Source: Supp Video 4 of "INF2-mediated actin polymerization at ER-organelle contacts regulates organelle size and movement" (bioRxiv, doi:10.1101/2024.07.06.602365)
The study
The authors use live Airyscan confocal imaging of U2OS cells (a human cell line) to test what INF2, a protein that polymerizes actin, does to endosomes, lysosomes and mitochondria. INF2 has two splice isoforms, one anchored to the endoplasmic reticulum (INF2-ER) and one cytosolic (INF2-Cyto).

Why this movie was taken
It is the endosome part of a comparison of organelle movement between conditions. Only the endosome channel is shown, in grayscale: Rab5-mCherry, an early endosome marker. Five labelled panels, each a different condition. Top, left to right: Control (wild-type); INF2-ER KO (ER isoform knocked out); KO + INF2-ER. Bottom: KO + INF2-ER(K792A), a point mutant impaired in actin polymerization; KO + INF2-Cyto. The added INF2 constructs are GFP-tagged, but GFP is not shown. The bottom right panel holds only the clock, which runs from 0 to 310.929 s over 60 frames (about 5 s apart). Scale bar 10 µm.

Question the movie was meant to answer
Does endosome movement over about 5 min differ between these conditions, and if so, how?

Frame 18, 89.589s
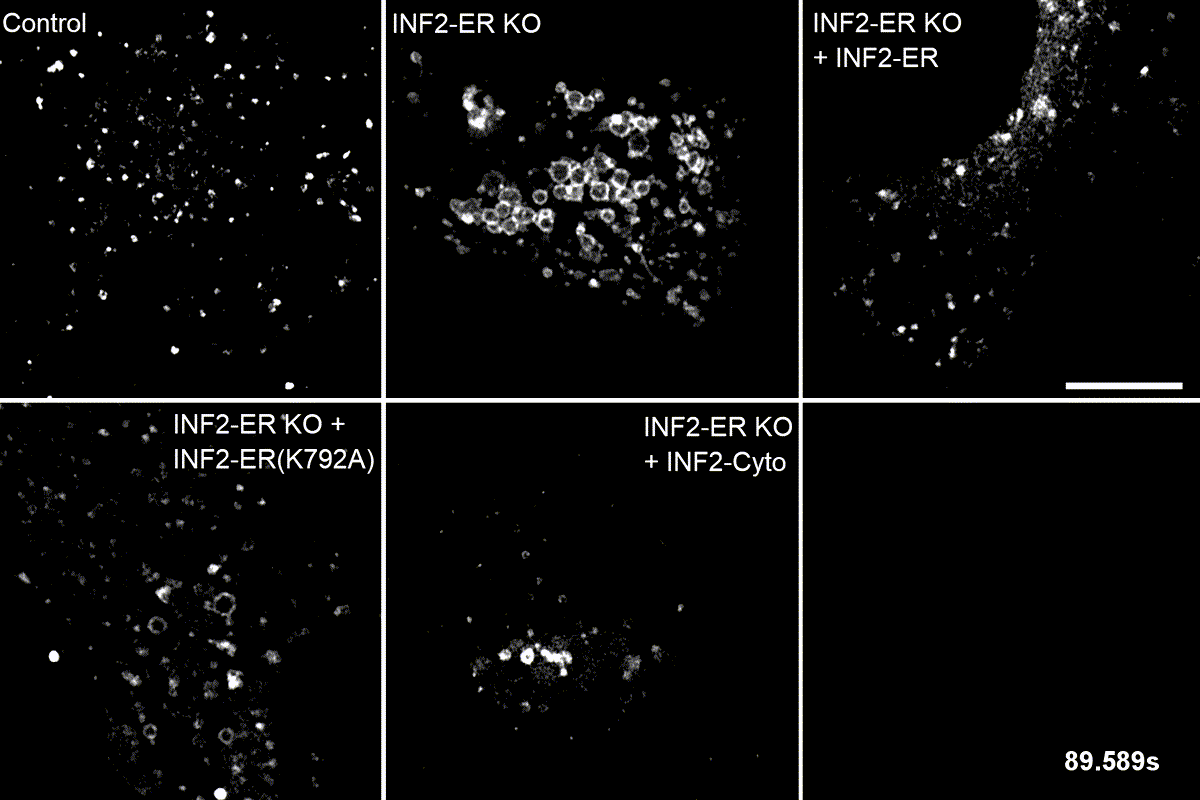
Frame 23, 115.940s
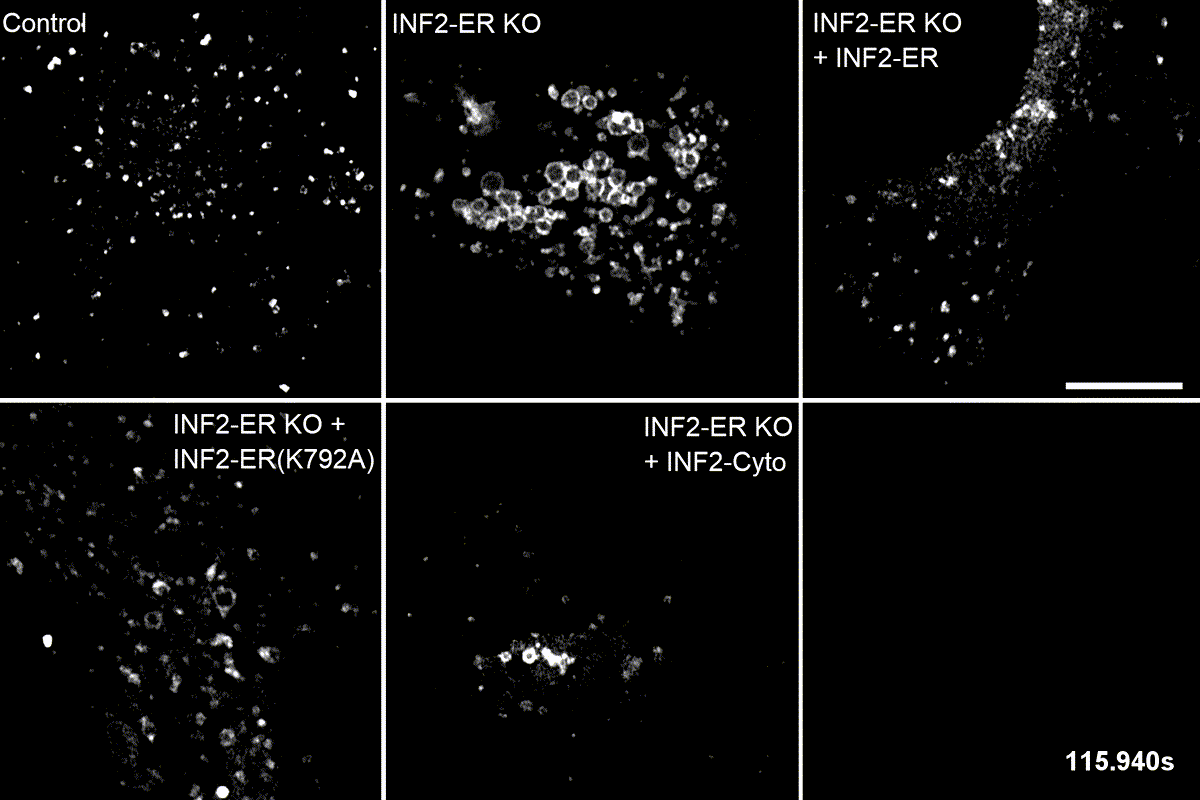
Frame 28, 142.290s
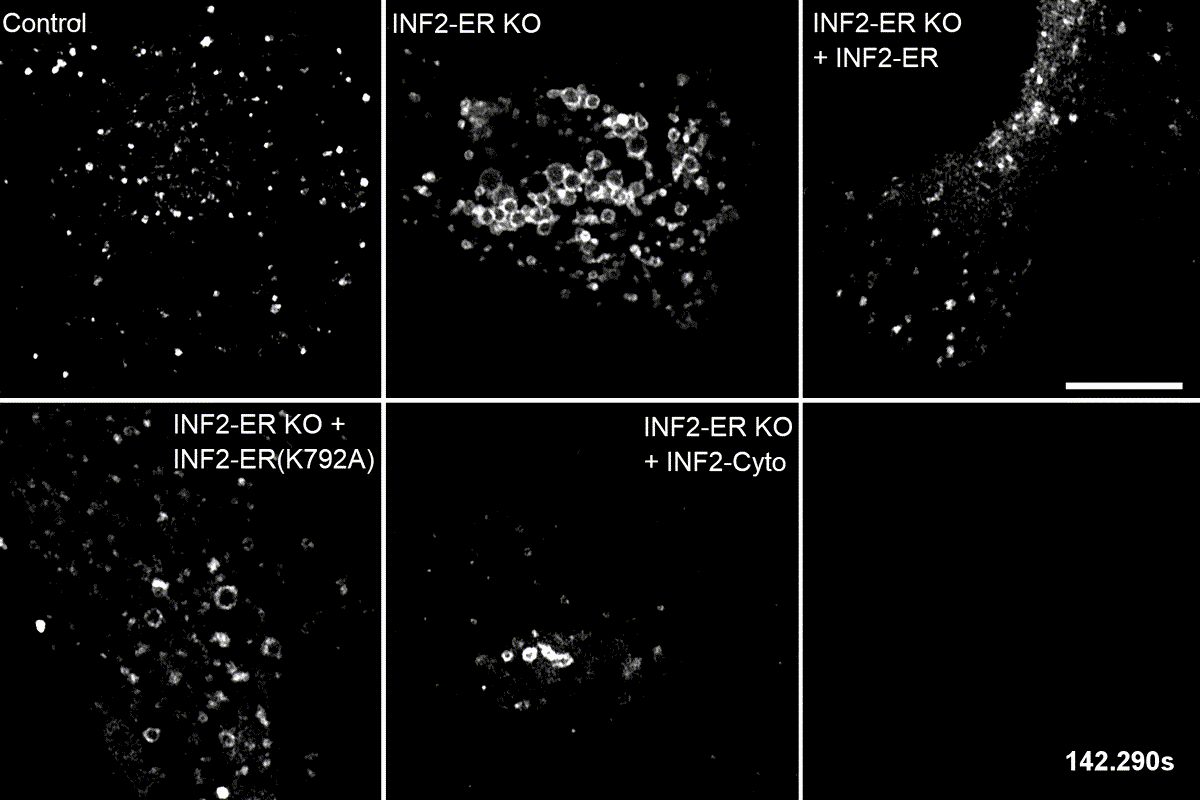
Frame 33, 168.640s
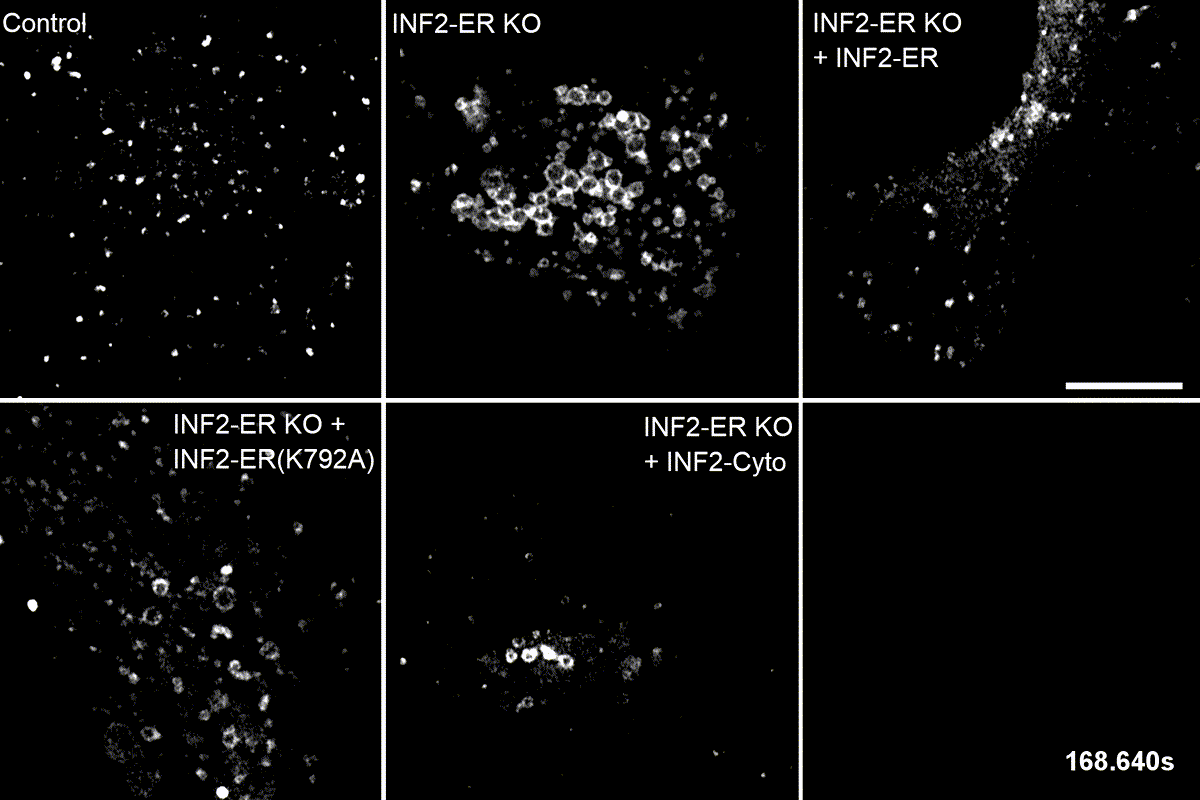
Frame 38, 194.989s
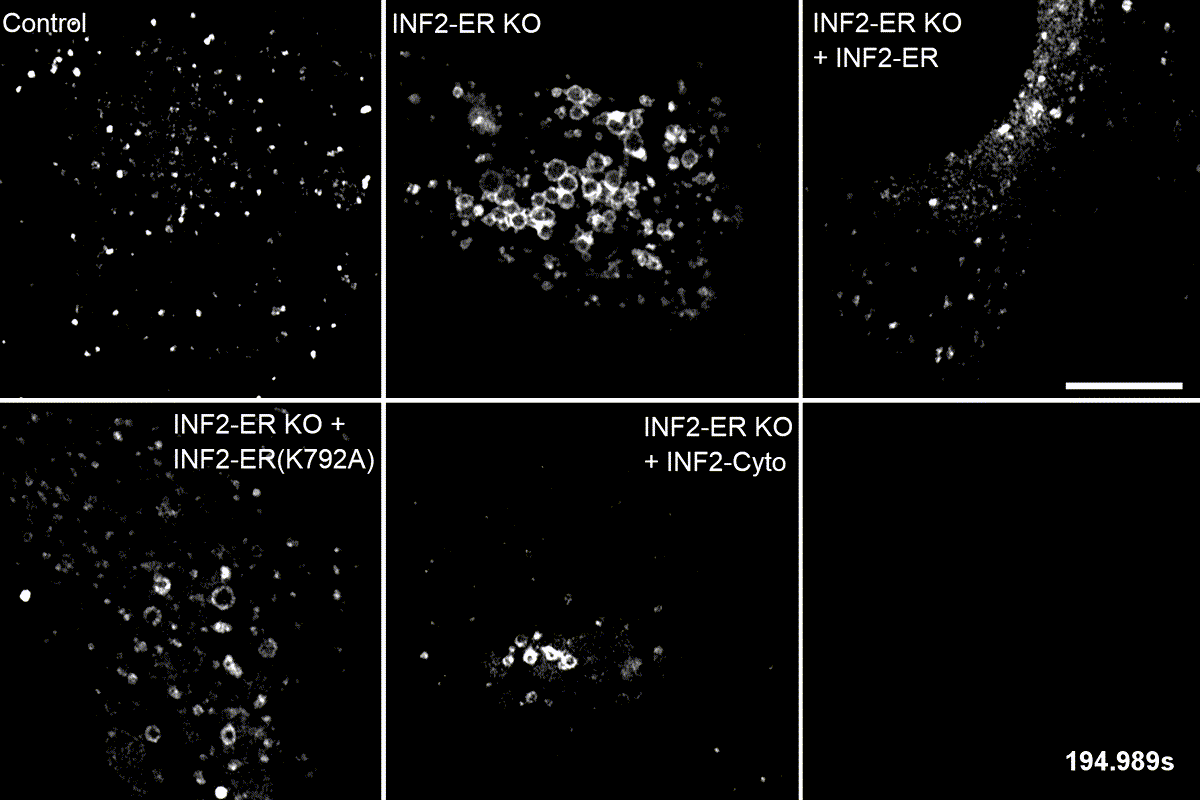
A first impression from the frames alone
Long Rab5-positive tubules persist in the knockout without a visible cut. Seen: a tail about 3-3.5 µm long stays on one endosome from 90 to 105 s. Later a thread grows from about 2 to 4 µm between 274 and 279 s and stays between two endosomes to the end. Known: sorting tubules are usually cut within seconds to tens of seconds, and ER contacts with actin help cut them. Inference: without INF2-ER, motors can still draw tubules but scission is delayed, which would also explain swelling because membrane is not exported. Rab5 marking the tubule itself is notable, since sorting tubules are often Rab5-poor.

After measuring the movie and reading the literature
Long endosome threads are real, delayed cutting unproven
In one cell lacking the ER form of the actin builder INF2, two thin Rab5-labelled threads about 3-4 µm long can be followed on endosomes for about 16-21 s and at least 32 s, but the same paper shows a similar thread lasting at least 23 s in a cell not described as a knockout, so these two threads do not show that cutting is delayed.

The claim of delayed cutting needs tubule lifetimes from many cells in control, knockout and rescue. That test cannot be run here: the movie has one cell per condition at 5 s sampling, and four automatic searches either missed planted threads or fired on clutter. Their raw outputs did not favour a knockout excess consistently: the thin-part search scored rescue above knockout, and the persistence search scored them nearly equal.

What is seen is solid. Early endosomes export cargo through thin membrane tubules. Both reported threads are in the one knockout cell (2 of 2). The tail is clear in frames 18-21 (90-105 s) and dims or breaks from frame 22. Its traced path is 3.1-3.9 µm including the head endosome, leaving out frame 20, where it touches a neighbour. The second begins as a stub in frame 53 and is a continuous bridge between two endosomes from frame 54 to the end, at least 32 s, with a traced path of about 4 µm. Cross-sections of 0.26-0.34 µm are close to resolution, and gap-free signal makes separate vesicles unlikely.

Abnormal lifetime is not shown. The tail lasts about 16-21 s, within the 'seconds to tens of seconds' the first reader called normal, and its end could be a cut, collapse or loss of focus. The bridge is cut off by the movie's end. Supp Video 1, in a U2OS cell not described as knockout, has a similar tubule of about 3 µm present from 0 s, joined to 22.8 s and then separating. It was chosen to show fission and expresses an ER-actin probe, so it shows possibility, not frequency. By eye, unblinded, I saw no comparable thread in 12 sampled frames each of control, rescue and K792A. The first two fit a knockout effect; absence in K792A does not.

The source paper holds most of the idea: knockout endosomes are often tubular, Fig. 2 shows longer threads, and fission rate is 42.9% lower but not significant. Figures for this movie plot mobility only. The nearest other paper, PMC5412567, shows that spastin or IST1 loss prolongs SNX1 tubules that usually break at ER crossings. What remains new is only the timing of two threads.

My reading: a genuine example of a reported phenotype, consistent with slower scission but not separable from more pulling, an endosome tether or ordinary lifetime. Cause and the link to swelling are untested.

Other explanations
These overlap, so the figures do not sum to one.
1) Ordinary tubule lifetime, seen more easily in a bright, crowded cell: about 40%. For: the Video 1 tubule; labelled area 177 vs 62 µm² in control. Against: Fig. 2 and none in sampled control frames.
2) More tubule pulling with normal cutting: about 15%. For: mobility up 31.5% in 12 cells per condition; the bridge completes within one 5 s interval. Not testable: no motor or microtubule channel.
3) Tether or fusion bridge between two endosomes, for the second thread: about 25%. For: both ends on endosomes, steady chord of 3.7-3.9 µm. Against: begins as a one-ended stub in frame 53.
4) Row of vesicles or motion streak: about 10%. Against: gap-free signal at one place in seven frames.
5) Rab5-mCherry overexpression enlarging or tubulating endosomes: expression per cell is unknown; not testable.

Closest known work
Nearest: PMC5412567 (passages read). Spastin or IST1 loss lengthens GFP-SNX1 tubule duration and reduces basal fission, scored live in 450 tubules per condition; over 80% of tubules in resolvable ER broke at ER crossings. Same idea of ER-linked scission failure; different protein and marker.
PMC11245118, the source paper (read by DOI): tubular KO endosomes and a non-significant fall in fission rate; no tubule lifetimes found.
PMC5179261 (passages read): automated counts of SNX1 tubules after spastin or IST1 loss, including a 2 µm length threshold.
PMC9274145 (passages read): type I coronin loss lets branched actin spread, prevents ER recruitment and stalls buds before fission. Opposite actin change, late endosomes.
PMC3380866 (search abstract only, not opened): actin depolymerization enlarges endosomes.
Left as new: only the timing of two individual Rab5 threads in one INF2-ER KO cell.

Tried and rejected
Four automatic searches meant to compare panels failed. Hessian ridge search: 3 of 240 injected threads recovered, known threads found in two listed frames only; output per 100 µm² was 0.07 KO, 0.00 control, 0.21 K792A. Thin-part search: 4 of 400 injected recovered, known thread in three frames only; its output went against a KO excess (per 100 µm²: KO 0.18, control 0.14, INF2-ER rescue 0.63, K792A 0.90, Cyto 0.60, Video 7 vehicle 0.86, LatB 0.37). Oriented line filter: 12/12 injected found in control and 9/12 in KO, but it fired on 340 control and 2,163 KO objects, clearly clutter. Requiring at least 6 frames: 5 control, 111 KO, 89 INF2-ER rescue, 81 K792A, 24 Cyto, 86 Video 7 vehicle; dominated by clutter, and the rescue is almost as high as KO. None supports a condition difference, and none rules one out. The by-eye check was unblinded and sampled 12 of 60 frames.

